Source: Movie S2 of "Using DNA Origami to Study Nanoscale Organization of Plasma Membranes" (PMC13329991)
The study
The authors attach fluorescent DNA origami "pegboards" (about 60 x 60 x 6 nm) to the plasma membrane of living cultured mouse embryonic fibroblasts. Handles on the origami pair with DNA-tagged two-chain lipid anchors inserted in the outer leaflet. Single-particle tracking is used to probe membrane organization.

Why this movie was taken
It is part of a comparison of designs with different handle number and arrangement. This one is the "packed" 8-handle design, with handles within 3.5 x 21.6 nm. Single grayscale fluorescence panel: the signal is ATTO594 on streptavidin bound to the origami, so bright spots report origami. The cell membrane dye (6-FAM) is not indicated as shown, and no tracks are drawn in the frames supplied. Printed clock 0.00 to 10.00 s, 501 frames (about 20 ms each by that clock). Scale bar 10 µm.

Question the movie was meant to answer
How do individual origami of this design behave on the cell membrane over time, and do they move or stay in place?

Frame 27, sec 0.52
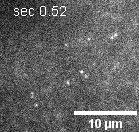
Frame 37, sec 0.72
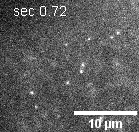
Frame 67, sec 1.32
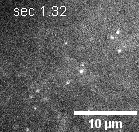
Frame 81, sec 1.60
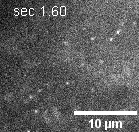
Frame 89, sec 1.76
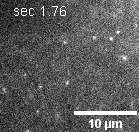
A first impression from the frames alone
A slow plate runs along one line for about 5 s, then turns. Seen in frames: from 0.28 to 5.42 s the plate advances about 2.4 µm, almost always toward the bottom of the field. Its sideways position stays inside a band about 0.5 µm wide. It then moves roughly 1 µm sideways by 6.60 s. The notes treat it as an isotropic random walker near 0.09 µm²/s. That value would give about 1 µm rms displacement along each axis in 5 s, so the long axis is high and the sideways axis is low. Other plates move in other directions, so sample drift does not explain it. Inference: the plate may be channelled between stress fibres or along a membrane ridge, retraction fibre or cell edge. Alternatively, it may have been internalized and carried. The average of about 0.5 µm/s seems fast for ordinary cortical flow. Positions were read by eye to about 0.1 µm, and this is one track picked out afterwards.

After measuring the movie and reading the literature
Origami's straight path fits chance diffusion
One DNA plate on a cell really did drift about 2.4 micrometres in nearly one direction for five seconds before turning, but after allowing for its having been picked out, a random walk of the same speed explains it, although a wide, weak channel cannot be excluded.

A membrane-bound DNA plate that advances one way for seconds could be following a ridge, an actin-bounded corridor or a motor. No actin image, drug or surface quencher accompanies this movie, so those causes cannot be tested directly. What can be tested is whether this one plate, of nine mobile long tracks, does more than diffuse.

The movement is real. The plate was fitted in each of frames 1-358, with no gap, no step above 0.30 µm and steady brightness. Between frames 15 and 271 it moved 2.39 µm down the image and 0.36 µm sideways, within a 0.73 µm band, then 0.85 µm sideways by frame 331. Other plates moved up and down in the same window, so neither stage drift nor common flow explains it.

Its steps look diffusive. Variances along the two axes are equal (1.04 at 20 ms, 0.99 at 100 ms), successive steps are uncorrelated, and the median turn is 88°. Forward and backward turns are about equally common at 60-200 ms. The advance comes in spurts with a 1.6 s stop. The '0.5 µm/s' is a net displacement divided by time.

Random walks are naturally elongated. Against simulations with the plate's own mobility, the hand-picked window has p = 0.036 but the whole track 0.19, and the best window 0.09. Allowing for the three mobile tracks long enough gives 0.20 for asymmetry, 0.18 for aspect ratio and 0.24 for net run.

Some results lean the other way. A constant-drift test gives p = 0.03 before correction for nine tracks. Sideways MSD flattens, p = 0.044, or 0.082 after scanning. The asymmetry test finds a 0.2 µm channel 82% of the time, but a 0.5 µm channel 15% and a 0.47 µm/s drift 33%. A thin fibre is therefore unlikely, while a broad corridor or weak drift is unproven rather than excluded. Across all raw movies, 9 of 84 mobile tracks are elongated at p < 0.05 against about 4 expected, mostly in the crowded spread-handle movie.

The source paper reports packed 8-handle plates as the most mobile 8-handle design, with diffusive medians of 0.069 or 0.114 µm²/s in two data sets, and pauses within paths of 72-handle plates. I found no mention of this run. Actin-aligned patterns of another outer-leaflet probe are published, so a corridor has precedent. The best reading remains a random walk picked out afterwards.

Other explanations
1. Brownian walk with brief pauses, the 'diffusion-confinement cycles' the paper shows for 72 handles (Fig. 3). For: frames 151-230 linger, net below 0.1 µm per axis. Against: tightest 80-frame stretch p = 0.063. About 12%.
2. Broad corridor (0.5-0.8 µm) between actin bundles or along a ridge. For: flattened sideways MSD. Against: not significant after scanning; no matching line seen in median or maximum projections. Direct test with actin image not possible. About 6%.
3. Membrane flow near 0.47 µm/s. For: drift test p = 0.03 uncorrected. Against: during the same window eight other tracks moved in y by -0.40, +0.28, +0.46, +1.79, -0.64, -2.32, -0.44 and +0.02 µm (coverage differs), so no common direction; advance stops 1.6 s. About 3%.
4. Internalised and carried. Against: no step persistence, steady brightness; not tested with a quencher. About 2%.
5. Narrow fibre, filopodium or edge (0.2 µm or less). Against: path 0.73 µm wide, and test power above 80%. About 1%.
6. Stage drift or joined tracks: other plates move differently and the track is gap-free. Below 1%.

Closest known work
Nearest: PMC13329991 (source, opened): same movie and design. The commonest mode for this design is diffusive (just under half of tracks, Fig. 2e) at similar D; pauses within paths shown for 72 handles. It does not analyse laboratory-axis anisotropy. Nothing established is left as new.
PMC13056362 (aTrack, passages read): likelihood tests of directed or confined against Brownian tracks; certainty depends on track length and velocity, and multiple-testing correction is essential. Same statistical issue, different data.
PMC13113970 (Ghosts on the Membrane, passages read): outer-leaflet GPI probe shows actin-aligned, cholesterol-dependent fibre patterns while its diffusion (about 0.31 µm²/s) is unchanged by the drugs. Physical precedent for a corridor, but image patterns, not tracks.
PMC6086833 (abstract only, not opened): nicotinic receptor tracks are Brownian, subdiffusive and more rarely superdiffusive, with pauses of about 36 nm radius.

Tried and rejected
Stage drift, duplicate frames and track swapping: checked and rejected. Motor-like persistence: absent from step correlations and turning angles. Sideways confinement and dwell tightness: p = 0.04-0.08, not significant after scanning. Two corrections to my own earlier family sizes: the 0.20 in a check counted one immobile track as mobile, and the 0.55 in a check wrongly gave all nine mobile tracks a 257-frame window; a check repeats both with the three mobile tracks long enough (0.20 and 0.18). The simulations give all three the target's D. Another main-movie track, from (88, 39) px, frames 1-154, is more elongated (A = 0.88, p = 0.002-0.006); it is 1 of 84 tested and was not pursued.

